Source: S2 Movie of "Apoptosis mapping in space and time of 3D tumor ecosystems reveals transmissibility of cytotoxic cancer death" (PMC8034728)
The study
The authors grow human cancer cells in 3D collagen gel inside microfluidic 'tumor-on-chip' devices, alone or with T cells or fibroblasts, film them for 2-3 days, and develop software (STAMP) that tracks cancer cells and maps apoptosis in time and space.

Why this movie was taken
It is the drug-treated condition of the breast cancer test case; a separate movie shows the same cells without drug. MDA-MB-231 triple-negative breast cancer cells are cultured alone, with 1 µM doxorubicin, a chemotherapy drug (IC50 of 2.8 µM in standard 2D dishes). One panel overlays transmitted light (grey), red and green. Red is CellTrace Yellow, a live dye loaded into the cancer cells before seeding. Green is CellEvent Caspase-3/7, a reporter in the medium that becomes fluorescent with caspase activity, used to mark apoptotic cells. 5X objective; one image per hour, planned for 72 h (71 frames in the file). No clock or scale bar is visible in the first and last frames.

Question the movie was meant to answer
In the presence of doxorubicin, does caspase signal appear in the cancer cells, when and where, and does its rate of appearance change over the recording?

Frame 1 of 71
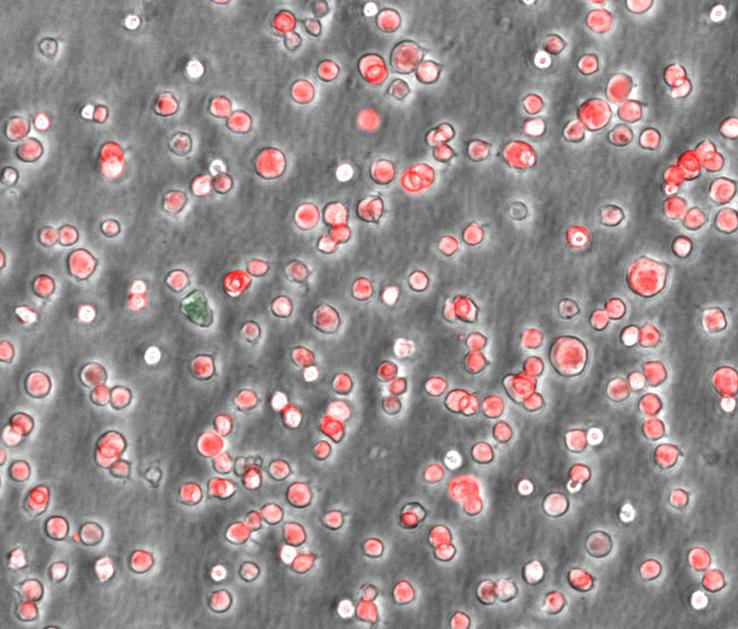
MDA-MB-231 breast cancer cells are suspended in a collagen gel with doxorubicin and no immune cells or fibroblasts, so any death here comes from the drug, the culture conditions or the cells themselves. In other work, these cells spread and migrate through collagen by pulling on its fibres. Doxorubicin enters the nucleus, intercalates into DNA and traps topoisomerase II, leaving double-strand breaks. This line carries mutant p53, so damaged cells may arrest or fail in mitosis before they die, probably with a delay of many hours. If mitochondria then release cytochrome c, caspases-3/7 switch on and cleave the CellEvent peptide, freeing a dye that fluoresces on binding DNA. The movie asks when and where that happens, at a dose below the 2D IC50.

At the start the population looks largely pre-apoptotic. Nearly all cells are rounded, singly or in small clumps, and only a few show short pointed protrusions, as expected soon after embedding. Most hold CellTrace, though unevenly, and a few have little. Several much larger cells are possibly polyploid, a form known in this line. CellEvent marks just one obvious object, irregular and lacking clear CellTrace; it is probably a cell that was already dying or dead, too early to credit to the drug.

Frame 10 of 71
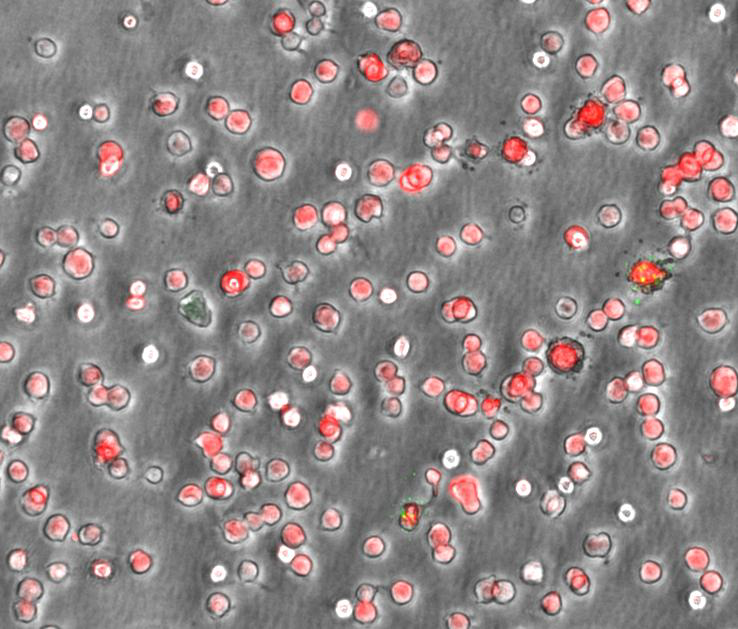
The first cancer cells have now entered apoptosis, and the process runs over hours in each cell. One very large cell shrank, its CellTrace growing more concentrated, and was blebbing by frame 4, about 3 h in. CellEvent appeared around its fragmenting edge an hour later and as bright spots within it by frame 7. A smaller cell also became CellEvent-positive by frame 9. In other work, caspase-3 cleaves ROCK1 and the resulting actomyosin contraction drives blebbing, so the reporter probably lags the first caspase activity here while freed dye accumulates.

By frame 10 several more cells, including large ones, are shrunken and shedding blebs without clear CellEvent, so the marker undercounts dying cells at this moment. Large, possibly polyploid cells seem over-represented, though numbers are small. The onset is earlier than the delay I suggested; doxorubicin could be responsible, but so could embedding stress. Most cells remain intact and barely migrate.

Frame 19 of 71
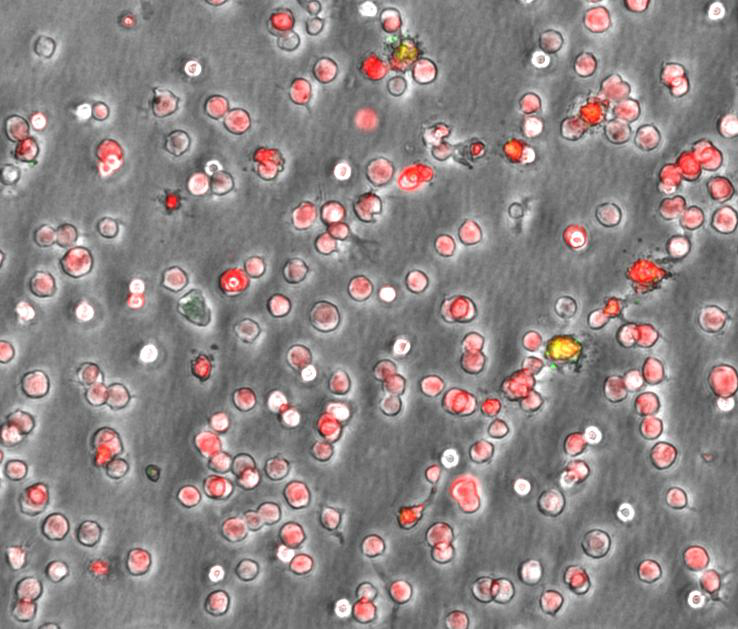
Apoptosis is spreading cell by cell, and several cells that were blebbing without CellEvent at 9 h have now become positive. The large cell right of centre, which collapsed into blebs at frame 10, gained CellEvent by frame 15 and brightened through frame 19. The big cell in the upper clump followed, with signal first at its blebbing margin and then across its body. In these two cells caspase product thus becomes visible about four to five hours after blebbing starts, longer than in the first cell to die, consistent with slow accumulation of DNA-bound dye. Some shrunken cells still lack clear signal, perhaps because activity is weak or death is caspase-independent.

New cells keep joining: another large cell collapsed into blebs around frame 17, and a small CellTrace-poor one at lower left condensed by frame 15, turning faintly positive by frame 19. The first large dying cell has lost roughly half of its peak CellEvent, perhaps through DNA breakdown or dye leakage, so the signal need not be stable. Most neighbours stay intact, and a few extend thin protrusions. This asynchrony fits cell-to-cell differences in damage or apoptotic threshold, but cannot by itself implicate doxorubicin.

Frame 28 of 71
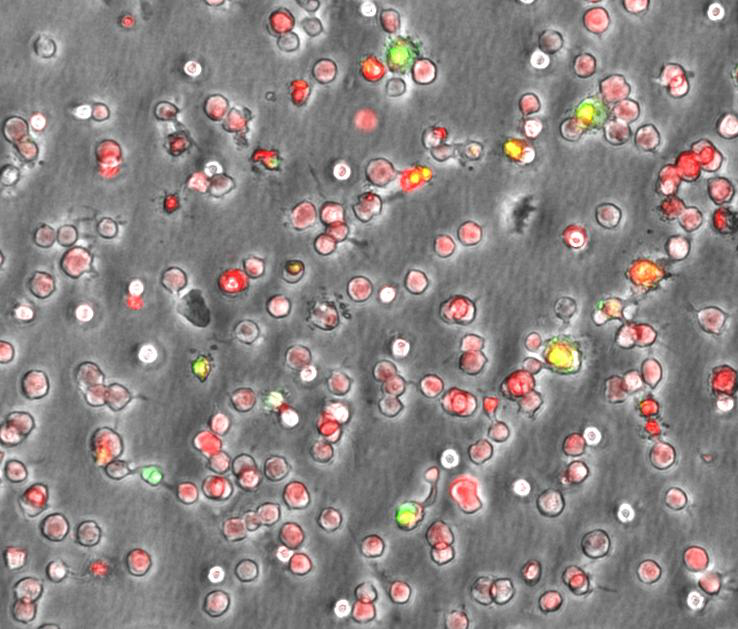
Apoptosis is now both recruiting new cells and reaching its terminal stage in earlier ones, and CellEvent-positive cells have roughly doubled since frame 19. The dying cells in the upper and upper-right clumps gained CellEvent, lost CellTrace and, by frames 27 to 28, rounded into swollen bodies. The small lower-left cell that condensed by frame 15 swelled over frames 26 to 27 and filled evenly with reporter. The large cell right of centre also swelled by frame 28 but kept more CellTrace. This suggests secondary necrosis: with no phagocytes to clear them, apoptotic cells probably lose membrane integrity and take up water, while reporter is still retained at this stage.

A blebbed cell left of centre turned positive by frame 23, hours after shrinking, supporting the lag. New collapses continue: a smaller cell compacted its CellTrace by frame 24 and was positive by frame 27. A large, weakly CellTrace-labelled cell near the centre sheds blebs over frames 26 to 28, but it keeps much of its volume and shows no CellEvent, so its commitment to death is uncertain.

The large fragmenting cell on the right, apparently the first to die, has brightened again beyond its earlier peak, so caspase product can still accumulate a day after blebbing. Most cells remain intact; scattered onset still favours cell-autonomous thresholds.

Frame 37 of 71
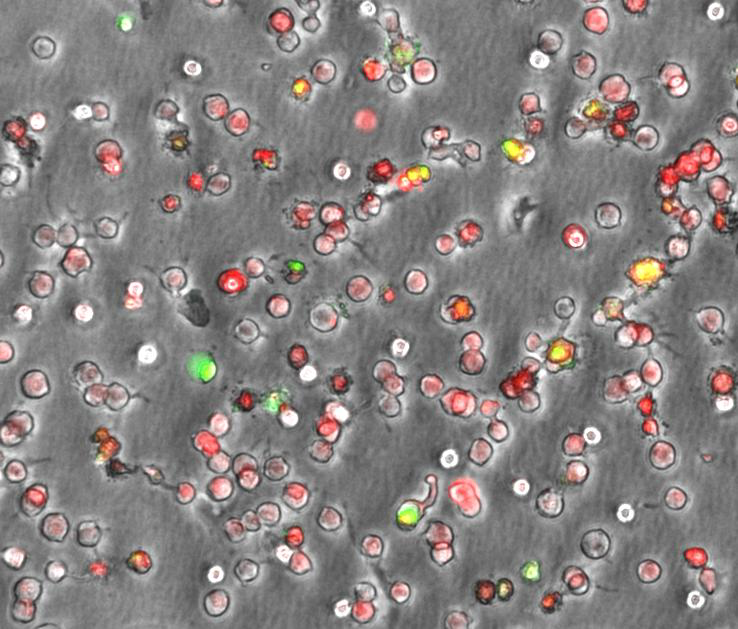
Death is now reaching many ordinary-sized cells, and new collapses seem more frequent than before, weakening my suggestion that large cells are over-represented. CellTrace concentrates as cells lose volume: a lower pair shrank by frame 33, and three cells left of centre condensed and blebbed by frame 37. Most newly shrunken cells still lack clear CellEvent, so the marker lags this wave. A large central cell collapsed at frame 30 and became positive by frame 35. A delayed rise fits accumulated doxorubicin damage, but the untreated culture must test that.

Blebbing is not always a point of no return. The large central cell that shed blebs over frames 26 to 28 rounded up again by about frame 30 and stays intact and CellEvent-negative, with weak signal only in the fragments beside it; an upper-left cell that blebbed at frame 28 also re-rounded. Recovery from a brief apoptotic stimulus is known in other cells (PMC5655817), and MDA-MB-231 cells treated with doxorubicin can slip out of a failed mitosis (PMC9960874); the movie cannot tell these apart.

Secondary necrosis gains support. One positive cell left of centre ballooned from frame 30, CellEvent filling its swelling blister. The small swollen lower-left cell deflated at frame 34 and lost its signal by frame 36. The swollen upper and upper-right cells lost most signal by frame 33, and the one right of centre deflated by frame 37, probably as membranes ruptured and contents leaked. The reporter therefore does not always persist.

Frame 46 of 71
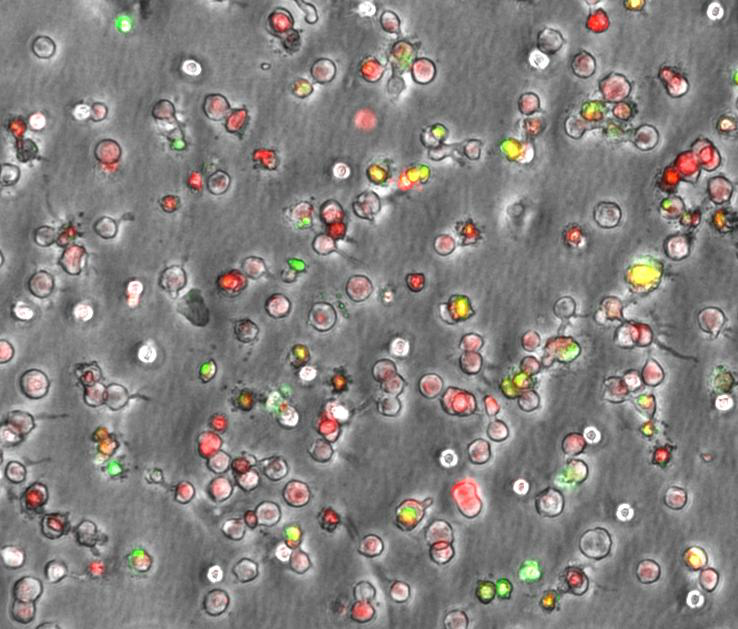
The wave of cells that shrank around frame 37 is now becoming visibly caspase-positive, so CellEvent is catching up with death rather than marking its start. Of the three blebbing cells left of centre, two turned clearly positive over frames 41 to 46 and the third only weakly. A CellTrace-poor, shrivelled cell at lower left lit up by frame 41, and the dense central clump by about frame 43. The lag is again several hours, but a few small condensed cells at upper left show little or no signal throughout, so delay may not explain them all; weak caspase activity or another death route could.

Recruitment continues among ordinary-sized cells: one in the lower-left cluster collapsed by frame 40, and the upper cell of a triplet was blebbing by frame 45.

The cell that ballooned from frame 30 lost its blister by frame 40, yet its compact body stays positive. Its cytoplasm probably leaked while chromatin held the DNA-bound dye, so rupture need not erase the signal. By contrast, a far-right cell that had been contracted for at least eight hours was brightly positive only at frame 40 and faint an hour later, so some cells pass through a caspase-positive state that an hourly count can almost miss.

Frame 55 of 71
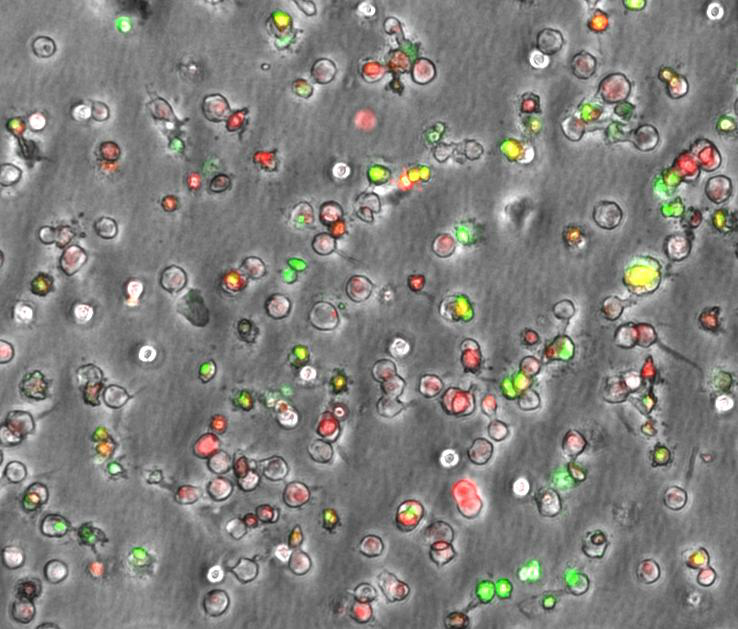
The backlog of shrunken cells is now converting to caspase-positive, while intact cells keep collapsing. In the right-hand clump, a condensed cell lit up by frame 51. The blebbed cell at the end of the right-hand row turned positive over frames 52 to 55, and three dark, blebbed cells at lower left are now positive too. One left-edge cell shrank by about frame 47 and is positive now, so the lag still spans hours. The rise in positive cells thus partly reports deaths that began earlier.

New collapses include a large, CellTrace-poor cell at lower right by frame 51, the lower cell of a central pair by frame 47, and a far-right cell by frame 53; all lack clear CellEvent.

A lower-right cell ballooned by frame 47, then lost its blister by frame 53 but kept a compact positive body, supporting cytoplasmic leakage with retained chromatin. One upper-left cell I called persistently negative has now turned positive, but others have not. Continued recruitment fits accumulating damage, without proving doxorubicin causes it.

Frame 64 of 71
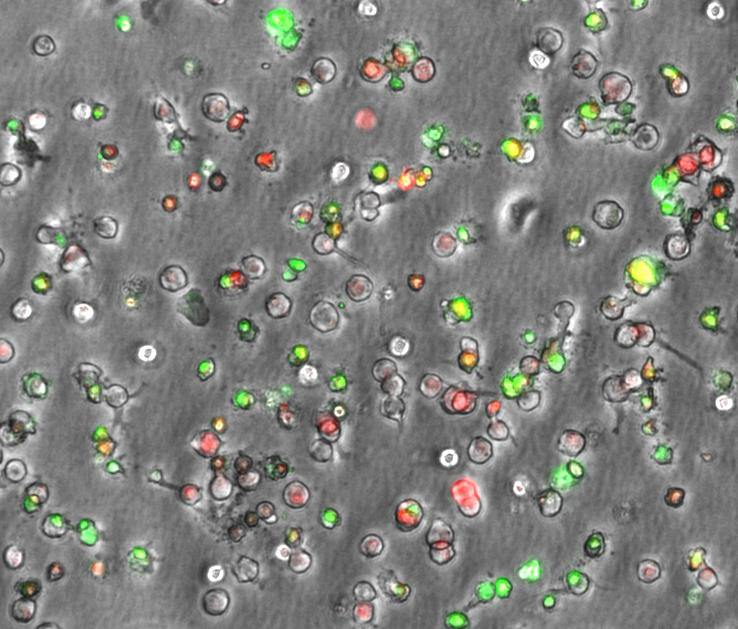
Cancer cells are still being recruited into death while the earlier backlog turns caspase-positive, so the positive population keeps growing with many intact neighbours remaining. Dark, shrivelled cells left of centre, at the right edge and at lower right are now clearly positive.

In the lower-left cluster, a cell that had been CellTrace-dense since about frame 41 shrank further into a small dark body by frame 58, still without CellEvent. Its right-hand neighbour blebbed at frame 61, and a lower cell broke up by frame 63. The blebbing neighbour showed CellEvent by frame 64, about 3 h later, a lag at the short end of what other cells show. These closely spaced deaths could reflect shared local conditions, though chance is possible in a crowded clump.

A positive cell near the top ballooned abruptly between frames 63 and 64, consistent with sudden membrane failure. Many positive cells have lost CellTrace, but so have intact ones: most intact cells have lost over four-fifths of theirs by about frame 61. Fading CellTrace is therefore not a sign of death; turnover of the labelled proteins is a likely contributor, with some dye fading possible. Two small condensed cells at upper left remain negative, keeping weak-caspase or caspase-independent death plausible.

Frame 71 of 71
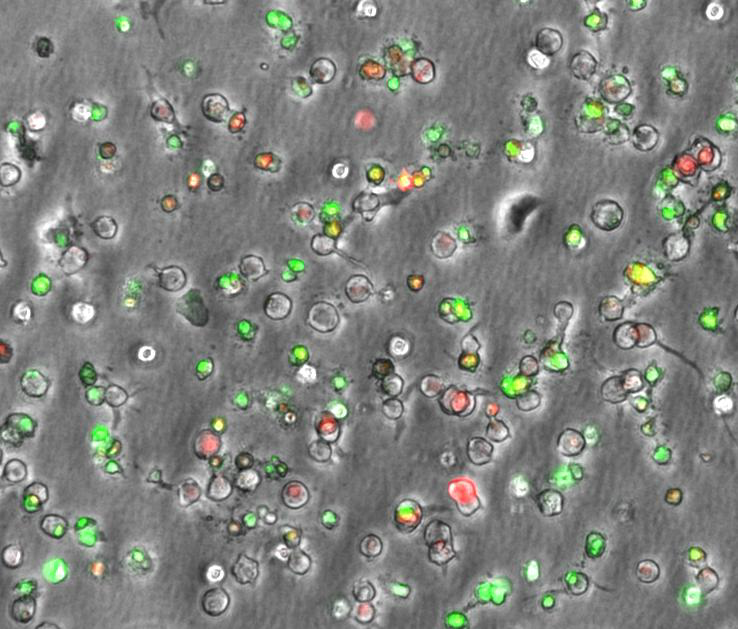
Apoptosis is still recruiting cells at the end of the movie, with no sign of a plateau. A left-edge cell and the top cell of a central row collapsed by frame 69 without clear CellEvent, and a lone CellTrace-poor cell near the upper-left corner has shrivelled since frame 64.

Late stages can be rapid. A rounded cell near the lower left condensed at frame 64, became positive at frame 67 and swelled over frames 68 to 69, probably as its membrane failed, so the whole sequence took about five hours. A clustered cell at the left edge was slower: irregular and blebbing since about frame 60, it showed signal mainly at its margin before its body turned positive at frame 71. The blister that appeared near the top at frame 64 has gone, leaving compact positive bodies, again suggesting retained chromatin. One upper-left condensed cell is now partly positive, weakening the case for caspase-independent death there, though a dark neighbour stays negative.

CellEvent thus began within hours, scattered among cells, and its positive population grew throughout. Many intact cells survive, compatible with partial killing below the 2D IC50, but only the untreated culture can assign doxorubicin's share.

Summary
MDA-MB-231 cells in collagen with doxorubicin died one by one over about 70 h, while many neighbours stayed intact. Doxorubicin is known to trap topoisomerase II and break DNA; damaged cells can then activate caspases-3/7, which free the CellEvent dye to bind DNA. A large cell was blebbing by 3 h and showed CellEvent by 4 h. About ten cells were positive by 18 h, and several of these were large. From about 30 h many ordinary-sized cells shrank, concentrating their CellTrace, and often became positive hours later. New collapses continued to 70 h.

Some positive cells swelled, formed blisters and then deflated. Some kept a compact positive body, probably dye held on chromatin, while others lost their signal within hours. This probably reflects secondary necrosis without phagocytes. Surviving cells barely migrated, although some extended long, thin processes, and several grew by about a fifth in diameter. Most cells that stayed intact lost over four-fifths of their CellTrace by 60 h, so its loss does not mark death.

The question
Yes, caspase signal appears in cancer cells. It begins at about 4 h, scattered singly and within clumps, with no obvious front, although some neighbours died close together. Counts of CellEvent-positive bodies were about 10 at frame 19, 25 at frame 37, 60 at frame 55 and 95 to 105 at frame 71, against roughly 170 CellTrace-labelled cells at the start. Net appearance was therefore below one per hour until about 36 h and about two per hour afterwards, with no clear plateau. Timing and location are answered clearly, the rate only approximately: one cell can break into several bodies, the reporter lags shrinkage, and some signals fade. This movie alone cannot attribute death to doxorubicin. In the companion untreated movie, with about 155 labelled cells at the start, the same count gave about 10 at frame 19, 20 at frame 37, 40 at frame 55 and 40 to 45 at frame 71. The early deaths therefore need not be caused by the drug, whereas the excess after about 40 h probably is; this rests on one field per condition.

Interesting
1. Shrinkage and blebbing often precede CellEvent, by about 1 h to many hours, and a few condensed cells stay negative. Slow dye accumulation, weak caspase activity or another death route could explain this. I am confident of the lag, not its cause. A caspase FRET sensor, a membrane-integrity dye and a pan-caspase inhibitor would separate them.

2. Two cells blebbed around frames 26 to 28 and then rounded up again; one stayed intact and negative to the end, the other shrank at about frame 46. Reversed early apoptosis or a failed mitosis could explain this. I am confident of the recovery, not its cause. A chromatin label with faster imaging would tell.

3. Large, possibly polyploid cells seemed prominent among early deaths, while other large cells survived. A large cell also collapsed and turned positive within about 13 h without drug, so embedding stress may be enough. My confidence is low because numbers are small. Tracking size and DNA content against death time, with and without drug, would test it.

4. Some CellEvent-positive bodies lie inside rounded outlines, as at frames 55 and 71. Engulfment by a neighbour is possible, but in two cases followed back, at about frames 24 and 38, the CellTrace compacted inside what looked like the cell's own outline, which remained as a pale, sometimes swollen remnant. My confidence is moderate for these two and low for the rest, since this is a single projected view. Confocal stacks with a membrane label and an acidic-compartment dye would decide.

